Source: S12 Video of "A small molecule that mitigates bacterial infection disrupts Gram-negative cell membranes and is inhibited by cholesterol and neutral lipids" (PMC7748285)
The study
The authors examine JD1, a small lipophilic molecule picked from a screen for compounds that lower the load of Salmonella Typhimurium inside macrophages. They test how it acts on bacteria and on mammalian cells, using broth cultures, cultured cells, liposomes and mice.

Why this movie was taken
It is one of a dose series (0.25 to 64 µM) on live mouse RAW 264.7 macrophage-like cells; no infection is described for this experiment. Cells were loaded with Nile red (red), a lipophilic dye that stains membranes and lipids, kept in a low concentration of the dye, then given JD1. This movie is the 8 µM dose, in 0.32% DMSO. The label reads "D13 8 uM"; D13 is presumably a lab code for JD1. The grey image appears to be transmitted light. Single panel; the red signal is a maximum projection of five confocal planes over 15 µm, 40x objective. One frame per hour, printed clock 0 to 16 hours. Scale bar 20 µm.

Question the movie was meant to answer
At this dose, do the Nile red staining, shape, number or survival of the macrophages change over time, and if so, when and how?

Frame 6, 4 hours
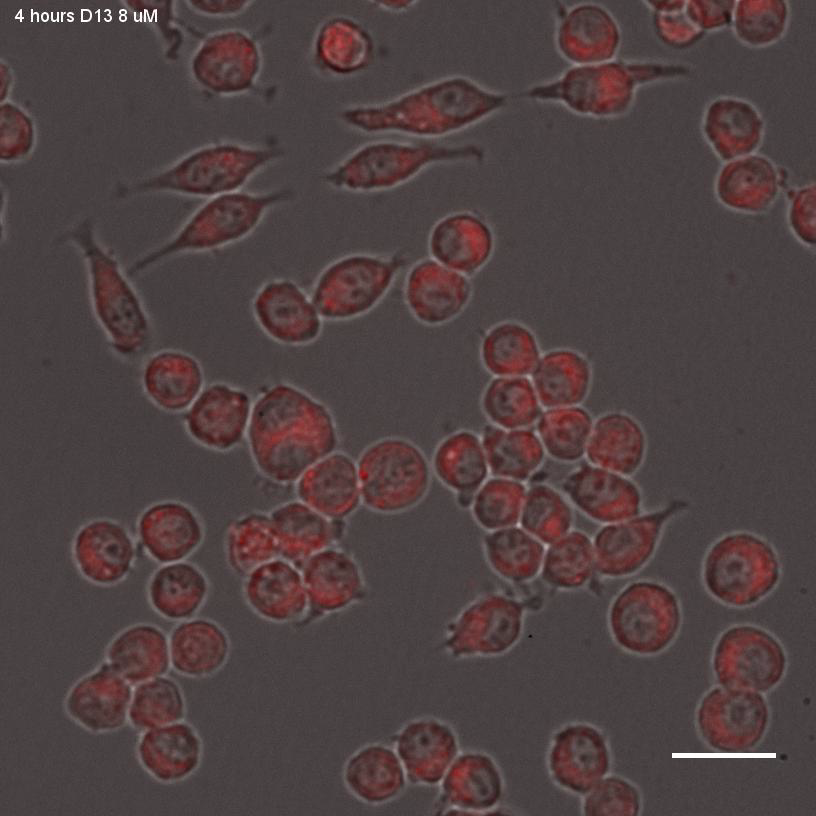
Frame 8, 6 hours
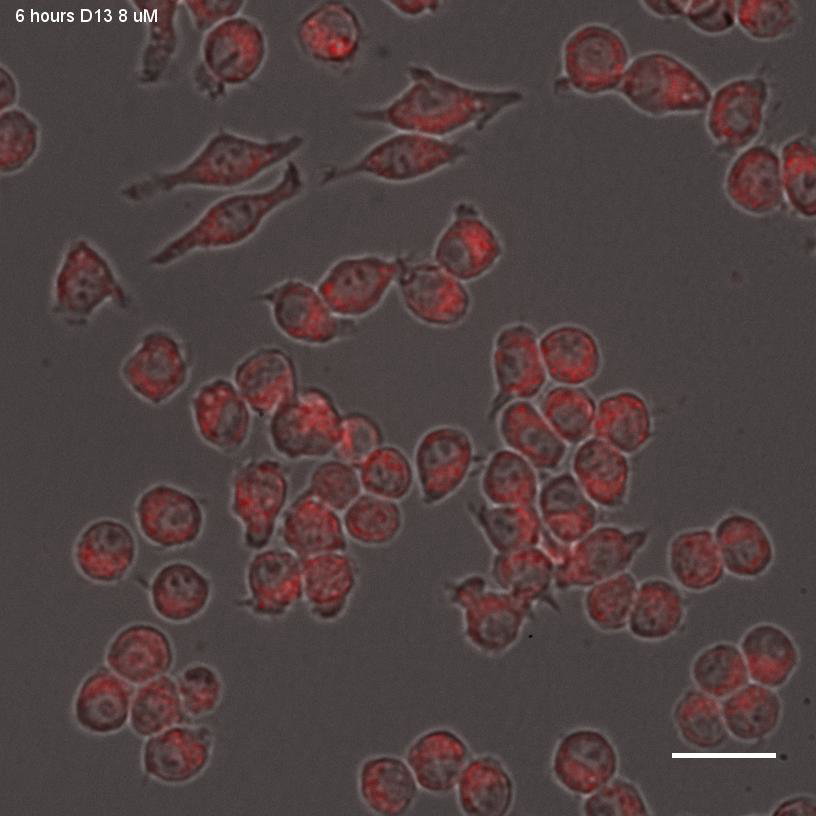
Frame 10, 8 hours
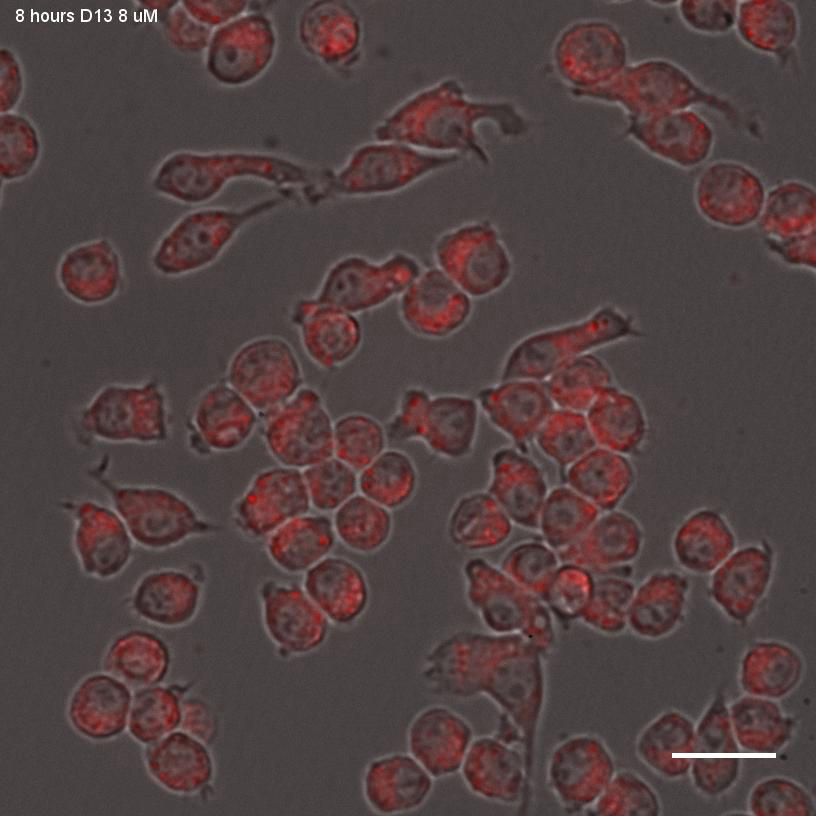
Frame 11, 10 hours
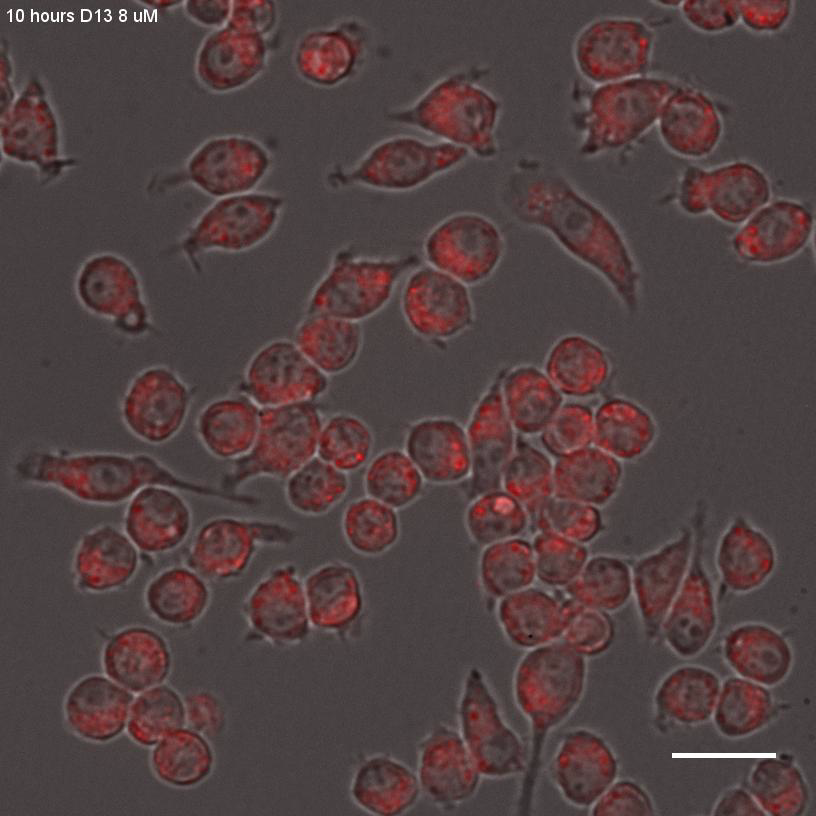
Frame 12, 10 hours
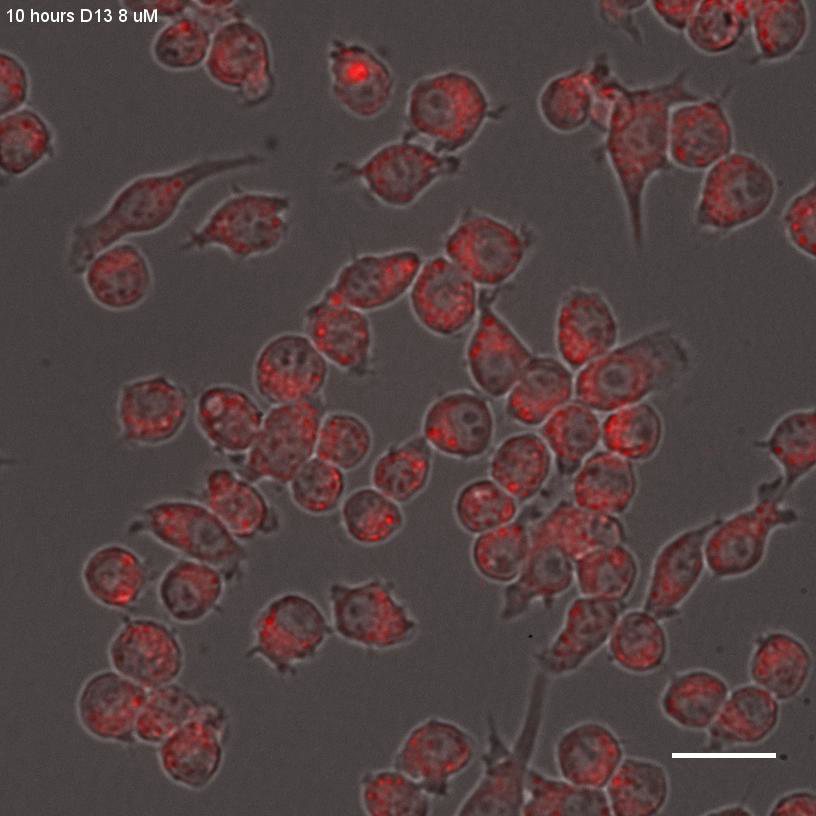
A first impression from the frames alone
Delayed build-up of bright Nile red foci across the population, levelling off while cells still crawl and divide. Seen: staining is smooth to mottled at first. Discrete foci appear by about 4 h, reach most of the layer by 8 to 10 h, coarsen, then level off by about 14 h, without mass death. The notes compared the other doses and found the foci absent at 0.25 µM and denser at 16 µM. Inference: a lag of hours followed by a plateau suggests a cellular response, such as droplet synthesis or lysosomal lipid storage, rather than simple dye partitioning. The plateau may be a new steady state that buffers a lipophilic compound. Nile red cannot separate droplets, phospholipid-rich lysosomes or compound-lipid aggregates, and no vehicle movie of this series was available.

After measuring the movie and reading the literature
Drug makes bright lipid spots build up slowly
Living macrophages given 8 µM JD1 slowly fill with bright Nile red spots from about 5 hours, levelling off per cell area near 13-15 hours; the source paper already reports the build-up, and what the spots are made of is untested.

What could not be tested comes first: no movie carries an organelle marker, washout or synthesis block, so the content and cause of the spots stay open, and only one field per dose is available.

Nile red stains lipid-rich structures. At 8 µM JD1 its pattern in live RAW 264.7 cells changes from smooth to many bright spots. Relative to each frame's own staining, spots cover about 1% of cell area at 1-3 h, exceed twice that at 5 h and reach about 7% by 13-15 h; the slope falls from 0.77 to 0.11 % per hour. Spots enlarge while cell-covered area nearly doubles. The first reader's observation is right. The levelling is per cell area and rests on about four frames; total spot area grows until 15 h. Mitoses were not counted by me.

Among five other doses, 4 and 16 µM repeat the build-up, 2 µM is marginal, 0.25 µM forms none and dims, and 32 µM loses cell area early. The plateau does not repeat: 4 µM still climbs and 16 µM peaks at 10 h and falls.

The interpretation is undecided. A lag does not show droplet synthesis: a very lipophilic compound (calculated LogP 12.5) entering slowly would also cross a detection threshold late, and earlier at 8 than at 4 µM. By this measure 16 µM is out of order, from a higher baseline. A plateau could be buffering, but dilution by growth or exhaustion of one dose would look the same.

One clue bears on what the spots are. At 16 h, 229 of 332 foci at 8 µM lie on dark transmitted-light granules, against 13% at edge-matched positions, up from 7 of 62 at 2 h; at 4 µM 197 of 335. At 16 µM it is only 50 of 210, and at 0.25 µM 5 of 68 against 6%. Shifting the image 8 pixels removes the link. This favours compact bodies over fluid membrane patches at 4-8 µM, but cannot separate droplets, lipid-filled lysosomes and drug deposits.

The source paper reports the central finding: puncta accumulate with dose and time and grow, and cells at 8 µM still divide. Fig 7A shows it beside a DMSO control without obvious puncta, which answers the vehicle part of the reader's refutation test. Puncta at all doses is not borne out at 0.25 µM here. Drug-induced droplets (PMC4714490) and phospholipidosis (PMC7664898) in this cell line are known. What I did not find reported is the time curve and the dark granules, a modest lead. Score low.

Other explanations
Each is a judgement on mechanism; they overlap and do not sum to 100%. 1) Slow uptake or partitioning of a very lipophilic compound (calculated LogP 12.5), foci becoming visible on crossing a threshold. FOR: visible onset moves earlier with dose (above twice baseline at 8 h for 4 µM, 5 h for 8 µM; about 2 h at 32 µM). AGAINST: 16 µM crosses at 7 h by this measure, out of order, because its baseline is higher. About 40%. It removes the argument that a lag proves synthesis. 2) Authors' reading, regions of fluid lipid. FOR: Laurdan shows fluidization in bacteria. AGAINST: Nile red brightness alone is not a fluidity measure here; 229 of 332 foci coincide with dark granules. About 20%. 3) Plateau as cellular buffering. FOR: density flattens at 8 µM while cells expand. AGAINST: 4 µM not flat, 16 µM falls, growth dilution or exhaustion of one dose gives the same curve. About 15%. 4) Dye, focus, vehicle or display artefact. AGAINST: DMSO and 0.25 µM lack the build-up. About 3%. 5) Phagocytosed debris. FOR: a few very large bright bodies. AGAINST: widespread small early foci with little death seen. About 5% as main cause.

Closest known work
Nearest: PMC7748285 (opened), same finding in the same movies; left as new only the time curve, the levelling at 8 µM and the dark-granule coincidence. PMC4714490 (opened in passages): YC-1 at 10-30 µM raises lipid droplets in RAW 264.7 over 12-48 h by oil red O and AdipoRed; same cells and a drug-induced droplet rise, different compound, endpoint stains. PMC7664898 (opened in passages): amiodarone and chloroquine phospholipidosis in macrophages including RAW264.7, Nile red among the stains; same kind of response, known cationic amphiphiles, endpoint. PMC9601186 (opened in passages): lipid puncta there are in bacteria with FM4-64, not macrophages. PMC3469554 (abstract only, not opened): clofazimine inclusions in macrophages.

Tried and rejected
Absolute thresholds alone: rejected for frame 1. Clipping as cause: rejected. Cell rim as cause of the dark coincidence: edge-matched chance is 13% against 69%, and shifting the image removes it. Colour crosstalk: unlikely, since luma correlation is also negative at 8 µM and brighter 16 µM foci are less dark. Against my reading: a pixel correlation of -0.36 already exists at 2 h at 8 µM, so correlation alone overstates the link, though only 7 of 62 foci hit granules then; weak excess at 2 µM from 2 h (12 of 106); 16 µM link weak; plateau not repeated; 16 µM onset out of order.

